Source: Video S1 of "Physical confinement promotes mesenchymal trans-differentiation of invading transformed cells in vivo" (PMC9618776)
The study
The authors express oncogenic KRasV12 in scattered cells of the outer epidermal layer of zebrafish embryos and ask how the mechanical surroundings of transformed cells affect their shape and fate. Earlier work from the same lab showed that such cells can leave the epithelium by basal extrusion, toward the inside of the body.

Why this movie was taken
It follows transformed cells over time in a living, anaesthetised embryo, filmed between 1 and 2 days post-fertilization. Embryos were injected with krt4:EGFP-T2A-KRasV12 and a p53 morpholino (which allows invading cells to survive). Green: EGFP, marking KRasV12 cells. Magenta: H2B-RFP (nuclei) and mCherry-utrophin (binds F-actin), apparently shown in one colour. Single panel, spinning disk confocal, 20x lens, one frame every 7 min. It appears to be the XY projection view, though this is not stated for the file. The printed clock is in minutes relative to a reference time set by the authors, from -581 to 126 min. No scale bar is seen in the first and last frames.

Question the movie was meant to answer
What happens over time to the position of a KRasV12 cell and to the shape of its nucleus, if anything?

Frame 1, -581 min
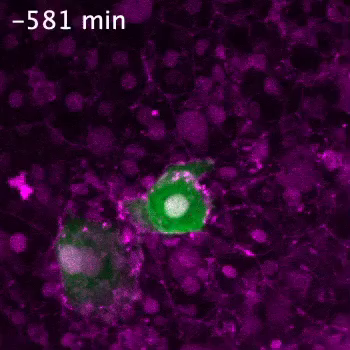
The zebrafish embryo's epidermis is a thin bilayer: flat periderm cells outside, basal cells beneath, resting on matrix over the internal tissues. Junctions and cortical actin normally hold the periderm cells in a tense, spread sheet. Here the krt4 promoter drives KRasV12 in scattered periderm cells. Because T2A releases EGFP as a separate protein, EGFP marks the transformed cell but does not show where KRas sits. Earlier work found that such cells can be extruded basally, into the body; p53 knockdown helps them survive there. The movie asks where a cell goes and whether its nucleus keeps its shape, which could reflect confinement or cytoskeletal force.

At the start, one strongly expressing cell has a compact body and a single, smooth, nearly circular H2B-RFP nucleus, so nothing is visibly deforming the nucleus in this plane. Dimmer EGFP extensions reach out on two sides, and utrophin puncta cluster along part of its border, suggesting locally concentrated F-actin in this cell or its neighbours. A nearby, much broader, weakly EGFP-positive cell with a larger nucleus looks more like a spread periderm cell. The compact cell may therefore already have left the sheet, but a projection cannot show its depth.

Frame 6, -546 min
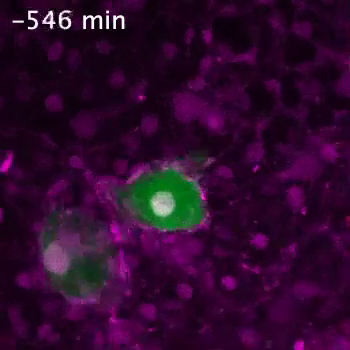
The strongly KRasV12-expressing cell is remodelling its body while its nucleus stays undeformed. Over 35 min its rounded EGFP-filled body broadens into a teardrop, tapering into the extension facing the weakly expressing cell, while the opposite extension dims and thins. This is probably cytoplasm redistributing as cortical tension and adhesion shift, but an extension tilting out of the plane would look similar. The H2B-RFP nucleus remains smooth and round, so these shape changes are not visibly squeezing it. Utrophin still lines the cell border; loss of finer puncta cannot be read as F-actin loss because the later frames are blurrier. Neighbouring nuclei shift too, so the cell's small displacement is not clear migration.

The weakly expressing cell's EGFP area becomes narrower and more oval, perhaps through contraction or a change in depth. Its "larger nucleus" now resolves into a compact bright nucleus beside a dim patch, so the earlier size comparison is unreliable.

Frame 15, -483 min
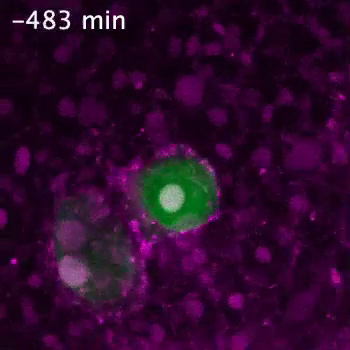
The strongly expressing KRasV12 cell is rounding up. Its remnant extension away from the weak cell is gone within about 20 min, while the taper toward the weak cell persists until about -497 min and is then largely drawn in, leaving a nearly circular body. Weakened adhesion with a contractile cortex would produce this; a taper tilting out of the plane could mimic the last step. Utrophin puncta line much of the rim and cluster in the gap facing the weak cell, but the shared channel cannot say which cell owns that F-actin. The H2B-RFP nucleus stays smooth and round, but its projected area grows by about a fifth, mainly between -539 and -525 min, while nearby nuclei do not enlarge. It has probably flattened slightly, or turned a broader face to the lens.

The weak cell's dim patch resolves into a second round nucleus, either its own or a neighbour's above or below. This cell has lengthened as surrounding nuclei spread apart along roughly the same axis, perhaps by passive tissue stretch. The strong cell's displacement is no greater than theirs, so invasion is not evident.

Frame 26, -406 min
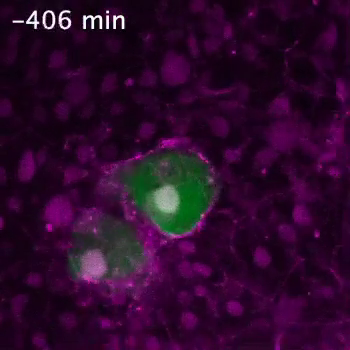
The strongly expressing KRasV12 cell does not stay rounded. It stays nearly circular until about -441 min, then by -427 min pushes or is pulled into a blunt corner, and is triangular by -406 min. The corner forms close to where its earlier taper lay, and it points toward a utrophin-rich patch that stayed beside the cell while it was round. The cell has therefore probably re-engaged the same attachment, although a pulling neighbour remains possible because utrophin runs beyond the brightest EGFP. Its H2B-RFP nucleus is now slightly oval and angular, the first hint of deformation, though mild enough to be a tilt.

The weak cell shortens, becomes compact and moves about one nuclear diameter closer to the strong cell. The second nucleus leaves its outline by about -434 min, so it most likely belonged to a neighbour. That nucleus travels with other large, dim nuclei, probably periderm, while both KRasV12 cells do not follow. The layers may therefore be sliding past each other, and the transformed cells may be uncoupled from the periderm; the earlier "tissue stretch" could partly be this shear. Depth remains unproven.

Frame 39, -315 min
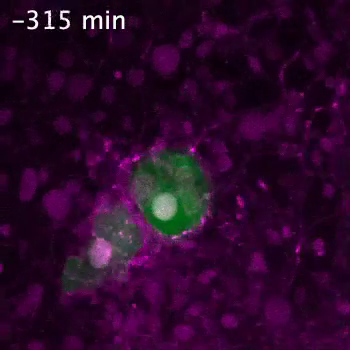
The weakly expressing KRasV12 cell has become the active one: it extends a second lobe and narrows in between, with its nucleus at the waist. It stays compact until about -378 min. By -364 min an EGFP-filled lobe emerges on the side away from the strong cell and enlarges, and the waist appears mainly between -329 and -315 min. This could be cytoplasm pushed through a gap in the surrounding tissue, or a contractile cortex driving a large bleb; utrophin does not clearly ring the waist. The H2B-RFP nucleus is oval, most so around -357 to -350 min, just as the lobe emerges and before the waist forms. Pulling toward the lobe is possible, but squeezing by a waist is unproven.

The strong cell draws in its corner and rounds up again. Its nucleus stays mildly oval until about -329 min and is nearly round by -315 min, so that deformation was reversible or a tilt. EGFP-poor patches spread through its cytoplasm, probably vacuoles or organelles, though the rounded one beside its nucleus could be an overlapping neighbour's nucleus.

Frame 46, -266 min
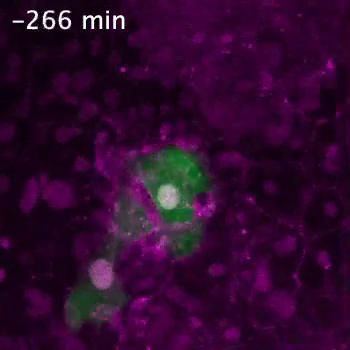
The weakly expressing KRasV12 cell is shifting its bulk into the new lobe. Its H2B-RFP nucleus moves out of the waist toward that lobe, mainly between -301 and -280 min, leaving a thin EGFP-positive neck to the shrinking original lobe. Two nearby nuclei hardly move and the strong cell's nucleus shifts slightly the other way, so this is better evidence of active translocation than before. As the nucleus leaves the waist it is drawn out along the neck, about one and a half times as long as wide from -294 to -273 min, then becomes rounder. That fits transient squeezing or pulling, although tilt remains possible.

The strong cell now sends out its own lobe. From about -301 min a dim EGFP patch appears beyond its utrophin-lined rim and enlarges, while the main body narrows to a wedge against an F-actin-rich band. The cell is probably pushing cytoplasm beneath or through a tight boundary, perhaps as a bleb. A utrophin-edged notch appears late on its far side. Its nucleus stays behind, mildly oval, and covers about a fifth less area than at -315 min, so only cytoplasm has visibly advanced.

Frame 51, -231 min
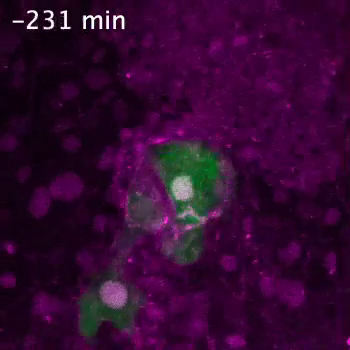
The weakly expressing KRasV12 cell keeps moving into its new lobe, leaving a lengthening, dim EGFP tether to its old lobe. Its H2B-RFP nucleus advances steadily, about one and a half nuclear diameters beyond the surrounding tissue since -301 min, while the old lobe and the strong cell's nucleus roughly keep pace with tissue drift, which strengthens the case for active translocation. The nucleus is now fully round, so any squeezing was reversible. Two EGFP-filled prongs now flank a deepening notch at the front, perhaps where the cell spreads around an obstacle.

In the strong cell, a utrophin-rich structure assembles between nucleus and lobe: a speck at -259 min becomes a bright arc by -252 min, then a branching arch near the neck. F-actin here could brace or constrict the neck, or coat an internal compartment; a chromatin fragment is less likely because the nucleus stays intact. The lobe still enlarges until about -245 min and then changes little, so the arch does not block filling at once. The nucleus does not enter the lobe, although its outline is slightly angular. The body meanwhile fills its side notch, so that indentation was transient.

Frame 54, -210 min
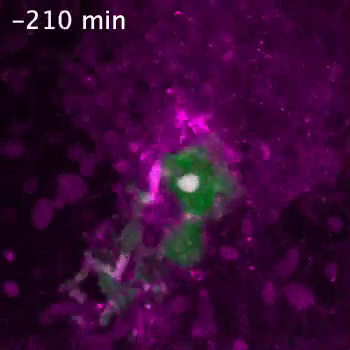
The weakly expressing KRasV12 cell halts and abruptly loses its compact form. By -224 min its front prongs draw back, the notch fills and its nucleus slips slightly toward the tether, so the earlier advance was not sustained. By -217 min the H2B-RFP nucleus has been replaced by a bright, narrow, two-lobed bar along the cell axis, nearly three times as long as wide, the strongest nuclear deformation so far. By -210 min EGFP is scattered through thin branches and ragged pieces, while nearby nuclei stay intact. This could be squeezing and branching through tissue crevices, or chromatin collapse and fragmentation during death, which p53 knockdown need not prevent; recovery or dispersal should distinguish them. Utrophin could contribute to the bar.

The old lobe shrinks to remnants as bright utrophin bars and patches appear around the strong cell, probably F-actin assembly, though condensed chromatin is possible. The strong cell's internal arch collapses into a band at the neck. Its lobe enlarges and brightens as its body shrinks, suggesting renewed cytoplasmic transfer. Its nucleus stays behind, only mildly angular, but covers about a third less area than at -231 min and is brighter, as if compacted or less flattened.

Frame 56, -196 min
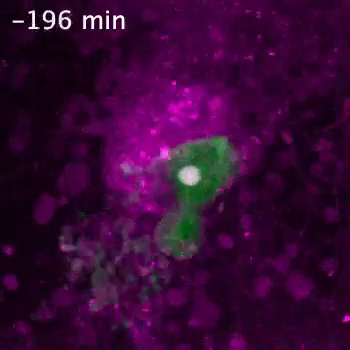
The weakly expressing KRasV12 cell has most likely died and fragmented. By -203 min its bright bar is gone and no round H2B-RFP nucleus reappears among the debris; by -196 min only dim, scattered EGFP-positive pieces remain. A cell squeezing through crevices should have kept or regained its nucleus, so death now explains the earlier bar better than migration, although its nucleus could have moved out of the imaged depth.

The strong cell instead reopens its neck. The utrophin band there disappears by -203 min, and EGFP now runs continuously from body to lobe, as if a contractile actin constriction had relaxed. Its body becomes a wedge with sharp corners, one meeting a utrophin-rich spot, suggesting local pulling or adhesion. Its nucleus rounds up again and moves only with the surrounding tissue, so it has not entered the lobe.

Beside it, the utrophin bars break into puncta within a broad haze, possibly F-actin remodelling in an overlying periderm cell.

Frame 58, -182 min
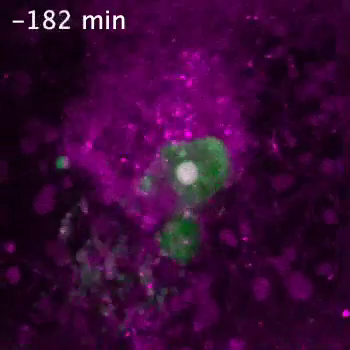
The strongly expressing KRasV12 cell is constricting the neck of its lobe, so the reopening was brief. By -189 min the EGFP bridge narrows beside faint utrophin specks, and by -182 min the lobe is a compact, rounded EGFP body. The bridge still carries about three-quarters of the lobe's EGFP signal, so the two remain joined. A contractile actin ring could be closing the neck, but no complete ring is visible. In earlier work, basal extrusion ended with an actin ring cutting off the cell's apical membrane (PMC8664939); whether this lobe is apical cannot be judged here. The H2B-RFP nucleus stays round in the main body, so a severed lobe would be anucleate: the cell would have shed cytoplasm rather than translocated. The main body loses its wedge shape and rounds up, as expected if pulling at the neck has eased.

The weak cell's debris persists without a recovered nucleus, further supporting death. A small, round EGFP-positive body, perhaps the fragment left beside the strong cell by the weak cell's old lobe, lies well clear of it by -189 min. It then moves another 1.4 nuclear diameters or so in 7 min, possibly carried by a phagocyte. The utrophin-rich haze spreads more broadly around the strong cell, perhaps in an overlying periderm cell.

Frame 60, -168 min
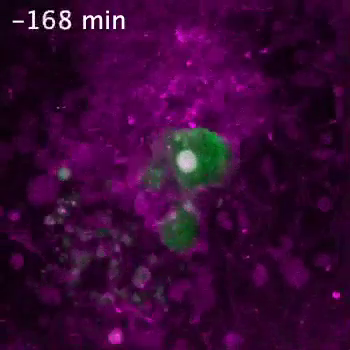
The strongly expressing KRasV12 cell and its lobe are both relaxing towards spheres, as expected if little cytoplasm now passes between them and cortical tension dominates each piece. The body's flattened side bulges out by -175 min. The bridge to the lobe keeps thinning and by -168 min carries a little over half the lobe's EGFP signal, but it has not broken. It ends in utrophin-positive spots that probably mark F-actin at the constriction. Body and lobe drift with nearby nuclei, and the H2B-RFP nucleus stays compact, at most marginally oval, so neither translocation nor clear nuclear deformation is evident. A faint EGFP patch beside the body broadens, perhaps a second small process or a fragment.

The weak cell's remains are resolving into rounder particles, including a ring-like body that appears by -175 min, consistent with apoptotic bodies or phagosomes. The small EGFP-positive sphere now moves towards this debris, against the tissue drift, which favours transport by a phagocyte, though none is labelled. The utrophin haze fades and becomes patchy, so that F-actin change, or shift in depth, was temporary.

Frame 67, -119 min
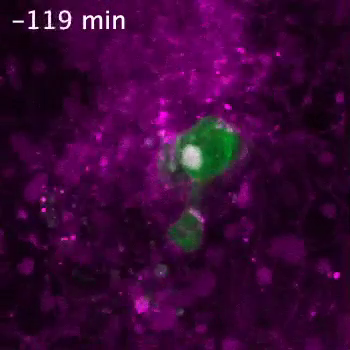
The strongly expressing KRasV12 cell keeps its lobe on a tether: the bridge thins to its faintest between -133 and -119 min, as a narrow EGFP-positive strand, yet never breaks, so the pinching did not complete. At its lobe end utrophin sharpens into a bright cap, probably F-actin constricting or reinforcing the neck. The lobe loses nearly a third of its area over these 49 min, so it is probably already draining through the strand, although a change in depth could contribute. The body loses its rounded form, becoming a wedge and then an oval elongating away from the lobe. Its H2B-RFP nucleus stays whole near the tethered side and is mildly oval at -119 min, suggesting slight pulling or tilt; it has not entered the neck.

The small EGFP-positive sphere travels toward the strong cell while nearby nuclei hardly move, meets the dim patch by -133 min and is no longer separate by -126 min. That patch, now granular and hugging the cell's flank, is perhaps a phagocyte containing EGFP debris rather than a second process. Most of the weak cell's debris has faded, consistent with clearance or bleaching.

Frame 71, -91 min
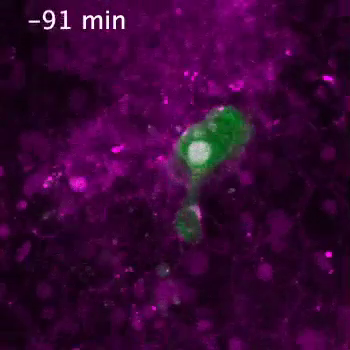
The strongly expressing KRasV12 cell is polarising away from its tethered lobe, with cytoplasm collecting at its far end while its nucleus stays near the tether. The body narrows from -105 min, and by -91 min an EGFP-filled bulge is set off by a shallow notch. Contraction behind the bulge could drive this, though no complete F-actin ring is visible. The tether's base becomes a brighter funnel as the lobe shrinks, mainly at its outer end. That suggests cytoplasm draining back through a still-open neck, although the utrophin cap persists and a depth change could contribute. The H2B-RFP nucleus is round again, so its oval shape was mild and reversible; it shifts only slightly away from the tether.

The granular EGFP patch on the flank thins to a faint halo from -105 min, so it may have dispersed, moved in depth or been a thin process. A bright H2B- or utrophin-positive body, if the same in each frame, crosses several nuclear diameters and then slows, probably a migrating leukocyte.

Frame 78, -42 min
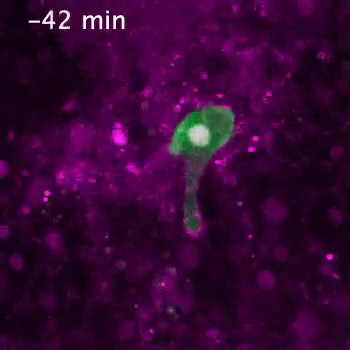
The strongly expressing KRasV12 cell is turning its pinched lobe into a trailing process as its body pulls away. The lobe drains steadily into a small end-knob, and the tether's base widens into a dim EGFP-positive funnel. The utrophin-rich band crosses the neck until about -77 min, then gives way to a thin rim around the knob. This probably means the F-actin constriction relaxed and cytoplasm flowed back, making shedding of the lobe less likely.

The H2B-RFP nucleus advances gradually, by less than one diameter, away from the nearly fixed knob. Nearby nuclei do not share this movement, so it suggests short active translocation with the rear anchored; the nucleus stays round. The body's notch fills by -77 min, and a blunt side corner appears by -42 min. From -63 min its far end holds a growing EGFP-poor compartment, perhaps a vacuole or an overlapping neighbour.

The bright, probably leukocyte-like body approaches until about -49 min but stops short of visible contact.

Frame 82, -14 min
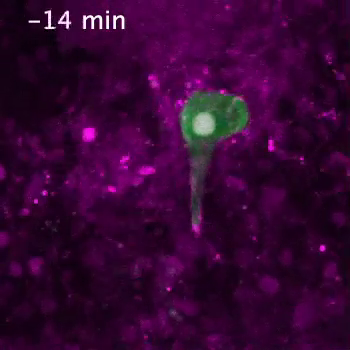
The strongly expressing KRasV12 cell is finishing its withdrawal from the lobe, leaving a thin, tapered tail. The end-knob empties between -28 and -21 min, leaving a utrophin-positive spot at the tip, probably F-actin at an adhesion or a contracted remnant. The tip stays nearly fixed while the H2B-RFP nucleus advances another half diameter or so. Nearby nuclei do not follow, supporting gradual forward displacement on an anchored rear. The nucleus remains smooth and round, so the cell has moved without visible squeezing in this plane.

As the knob drains, the body broadens and its side corner smooths out, as expected if returning cytoplasm fills it. A shallow, utrophin-spotted notch on that flank appears by -28 min and is gone by -14 min. The large EGFP-poor compartment loses its sharp border, and only a smaller patch remains in a side bulge, which fits vacuole remodelling or an overlapping neighbour moving off.

The probable leukocyte jumps away between -35 and -28 min, then stops, so its approach produced no visible engagement.

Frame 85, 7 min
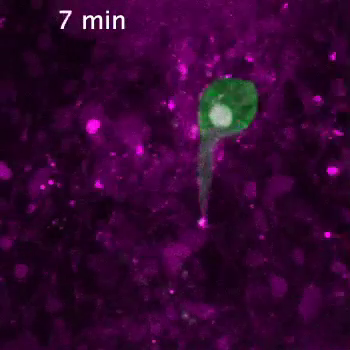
The strongly expressing KRasV12 cell is gathering its cytoplasm into a rounded body on its persistent tail. Its side bulge is drawn in as the part away from the tail swells, leaving a compact head set off to one side of the tail base. The flank opposite the former bulge flattens to a sharp corner at 0 min, then rounds by 7 min, as expected if cortical tension restores the shape after a brief pull. The smaller EGFP-poor patch disperses into faint mottling.

The tail narrows to a point but barely lengthens, and its tip keeps a compact utrophin-positive spot, consistent with F-actin at an anchor. The H2B-RFP nucleus shifts mainly sideways, partly with the tissue, so forward translocation has slowed; it stays essentially round and outside the tail.

A bright elongated body, probably a leukocyte, moves in slowly, then quickly between -7 and 0 min, and lies against the tail base by 7 min. Contact seems likely, but the projection could hide a gap in depth.

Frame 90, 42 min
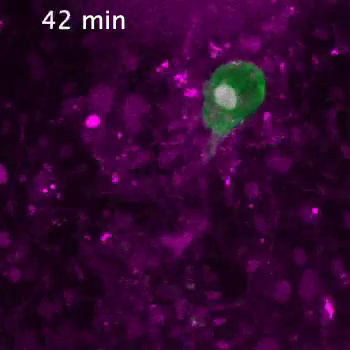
The strongly expressing KRasV12 cell is releasing its rear anchor and reeling in its tail. The tail tip stays fixed until 14 min. By 21 min the EGFP-filled tail has shortened sharply, leaving a small EGFP- and utrophin-positive spot at the old anchor, with at most a faint thread between them. This looks like tension breaking or thinning the tail near its attachment, as when migrating cells leave membrane behind. The spot then fades while the remaining stub retracts more slowly. Cytoplasm probably returns to the body, which fills out at the tail base into a teardrop.

The H2B-RFP nucleus advances by almost one diameter away from the old anchor, about half of it shared with nearby tissue. It also becomes clearly deformed: by 35 to 42 min it is angular and roughly 1.3 to 1.4 times as long as wide. From 14 min a thin H2B- or utrophin-positive strand runs from its side away from the tail into the cytoplasm. That suggests local pulling, perhaps by F-actin, rather than squeezing in a gap.

The probable leukocyte slides from the tail base up the cell's flank, then stays beside it with a visible gap. Similar bright bodies lie nearby, but none engulfs the cell.

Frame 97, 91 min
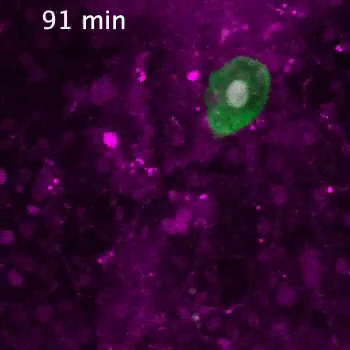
The strongly expressing KRasV12 cell finishes retracting its tail and becomes a compact ovoid with no protrusion. The remaining stub shortens through 56 min, is barely visible at 63 min and is gone by 77 min. The former rear is left blunt and becomes the brightest EGFP region, probably because returned cytoplasm has thickened the cell there. With the anchor lost, cortical tension can shape the body evenly.

The body itself scarcely advances. Its H2B-RFP nucleus shifts by about half a diameter from near one flank toward the cell centre, so this is mainly internal recentring, not translocation. The nucleus loses its angular outline but elongates into a smooth oval, most clearly at 84 to 91 min, when it is about 1.35 times as long as wide. Its projected area peaks around 70 min and then falls, so it may be changing thickness or orientation; no narrow gap is seen to squeeze it. The near flank bulges outward from 63 min, with an EGFP-poor patch inside, probably a vacuole or organelles, then draws in with a shallow notch by 91 min.

The probable leukocyte touches or nearly touches this flank around 63 min, then moves off without visible engulfment. In other zebrafish work, neutrophils briefly contacted RAS-transformed skin cells and then left (PMC3001901).

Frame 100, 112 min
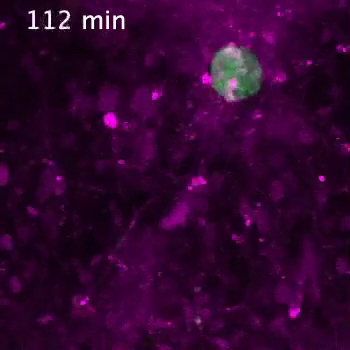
The strongly expressing KRasV12 cell abruptly collapses, probably by dying. At 98 min its H2B-RFP nucleus is still whole and oval, but smaller and brighter than at 91 min, perhaps an early sign of condensation; a small pointed corner forms on the cell's edge and the EGFP-poor patch on its flank becomes paler and more mottled. By 105 min the discrete nucleus is gone: H2B- or utrophin-positive patches are scattered through a shrunken, ragged body, with strong EGFP left mainly at the former rear. By 112 min the cell is a mottled sphere with little more than half its area at 98 min and its brightest patches near two opposite sides.

Apoptotic contraction with F-actin reorganisation and chromatin breakdown would fit the speed of the change, and resembles the weak cell's end. Mitotic rounding with nuclear envelope breakdown is an alternative, but no chromosome plate is visible, and the shared channel cannot separate chromatin from F-actin. No squeezing in a narrow gap precedes the breakdown.

A probable leukocyte approaches and touches or nearly touches the flank by 112 min, but only after collapse has begun, and does not visibly engulf the cell.

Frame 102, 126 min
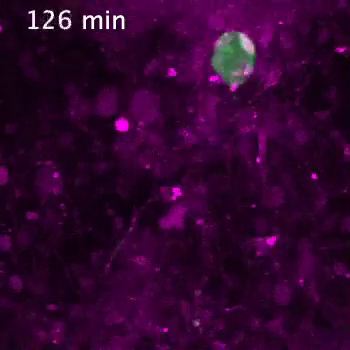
The strongly expressing KRasV12 cell keeps shrinking after its nucleus is lost, which strengthens the case for death; its area falls by almost another fifth. By 119 min the mottled sphere becomes angular with one blunt point, and by 126 min it is a smaller oval tapering to an H2B- or utrophin-positive tip. The scattered patches give way to a bright crescent along one edge and a smaller patch nearer the tip, around a more even EGFP interior. They could be condensed chromatin pushed to the periphery or cortical F-actin, with the tip perhaps a last adhesion. No round nucleus, chromosome plate or cleavage furrow appears, so mitosis is less likely. Unlike the weak cell, this one stays whole and EGFP-rich as filming ends, so death remains unproven.

The shrinking body shifts away from its tip, slightly against the neighbouring nuclei. One probable leukocyte stays beside it and another approaches, without engulfment.

Overall, the cell crossed about six nuclear diameters of the field while its nucleus was intact, roughly half of that as tissue drift. The nucleus was round to moderately oval and changed size on the way; the lasting change was this abrupt breakdown.

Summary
Periderm cells normally stay spread within a tense bilayer, held by junctions and cortical actin. The two KRasV12 cells here behave instead like loosely attached, contractile cells. The strong cell starts compact, rounds up by -483 min and cycles between corners and round shapes. From -301 min it pushes out a cytoplasmic lobe. Its neck, marked by utrophin, narrows, reopens and narrows again; the bridge is faintest at -133 to -119 min but never breaks. The lobe shrinks steadily from about -189 min, and from -91 to -14 min the body pulls away, leaving an anchored tail. The tail releases by 21 min and is fully retracted by 77 min. The nucleus disappears between 98 and 105 min and the cell shrinks to less than half its area, probably dying.

The weak cell shifts its nucleus through a narrow neck (-301 to -231 min), then fragments from -217 min, most likely by death despite p53 knockdown. Contractile F-actin probably drives the reshaping, but neither force nor depth was measured.

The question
The movie answers partly. The strong cell changes position: by 98 min its nucleus has travelled about six nuclear diameters across the field. Roughly half is drift shared with nearby nuclei, leaving about two to four diameters of its own. The clearest part is nearly two diameters between -91 and 98 min, supported by separation from the anchored tip. Depth, and so basal extrusion or invasion, cannot be judged.

Its nucleus stays whole through 98 min but does change. Its projected area falls by almost half between -315 and -210 min, while the weak cell's nucleus keeps its size until -224 min, and later recovers; flattening, compaction or tilt could each contribute. It is mildly oval at times (-406, -119 min), then clearly so at the end: angular and about 1.3 to 1.4 times as long as wide at 35 to 42 min, and a smooth oval at 84 to 98 min. It is lost by 105 min, without visible squeezing beforehand. The weak cell's nucleus stretches to about one and a half times its width at -294 to -273 min, rounds up, then becomes a bar at -217 min, probably during death.

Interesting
1. The strong cell nearly pinches off an anucleate lobe, then probably recovers its cytoplasm and keeps the remnant as a rear anchor (-182 to 14 min). In basal extrusion, an actin ring cuts off the apical membrane (PMC8664939); here a similar constriction may have failed and been reused in migration. I am confident of the sequence, less of the mechanism. Test: myosin and membrane reporters, with laser cutting of the tether or local myosin inhibition.

2. The weak cell's nucleus recovers from narrow-neck passage, yet the cell fragments about an hour later. Passage might have damaged it, or death was independent; confidence is low. Test: nuclear-rupture, DNA-damage and caspase reporters, comparing cells that do and do not pass necks, with and without p53 knockdown.

3. A small EGFP-positive sphere moves past the weak cell's debris to the strong cell (-189 to -126 min), and bright mobile bodies later visit that cell without visibly engulfing it. Phagocytes may carry tumour-cell debris and survey survivors, as leukocytes contact RAS-transformed cells in zebrafish skin (PMC3001901). Confidence is moderate for directed movement, low for identity. Test: macrophage and neutrophil reporters with 3D imaging, then macrophage depletion.

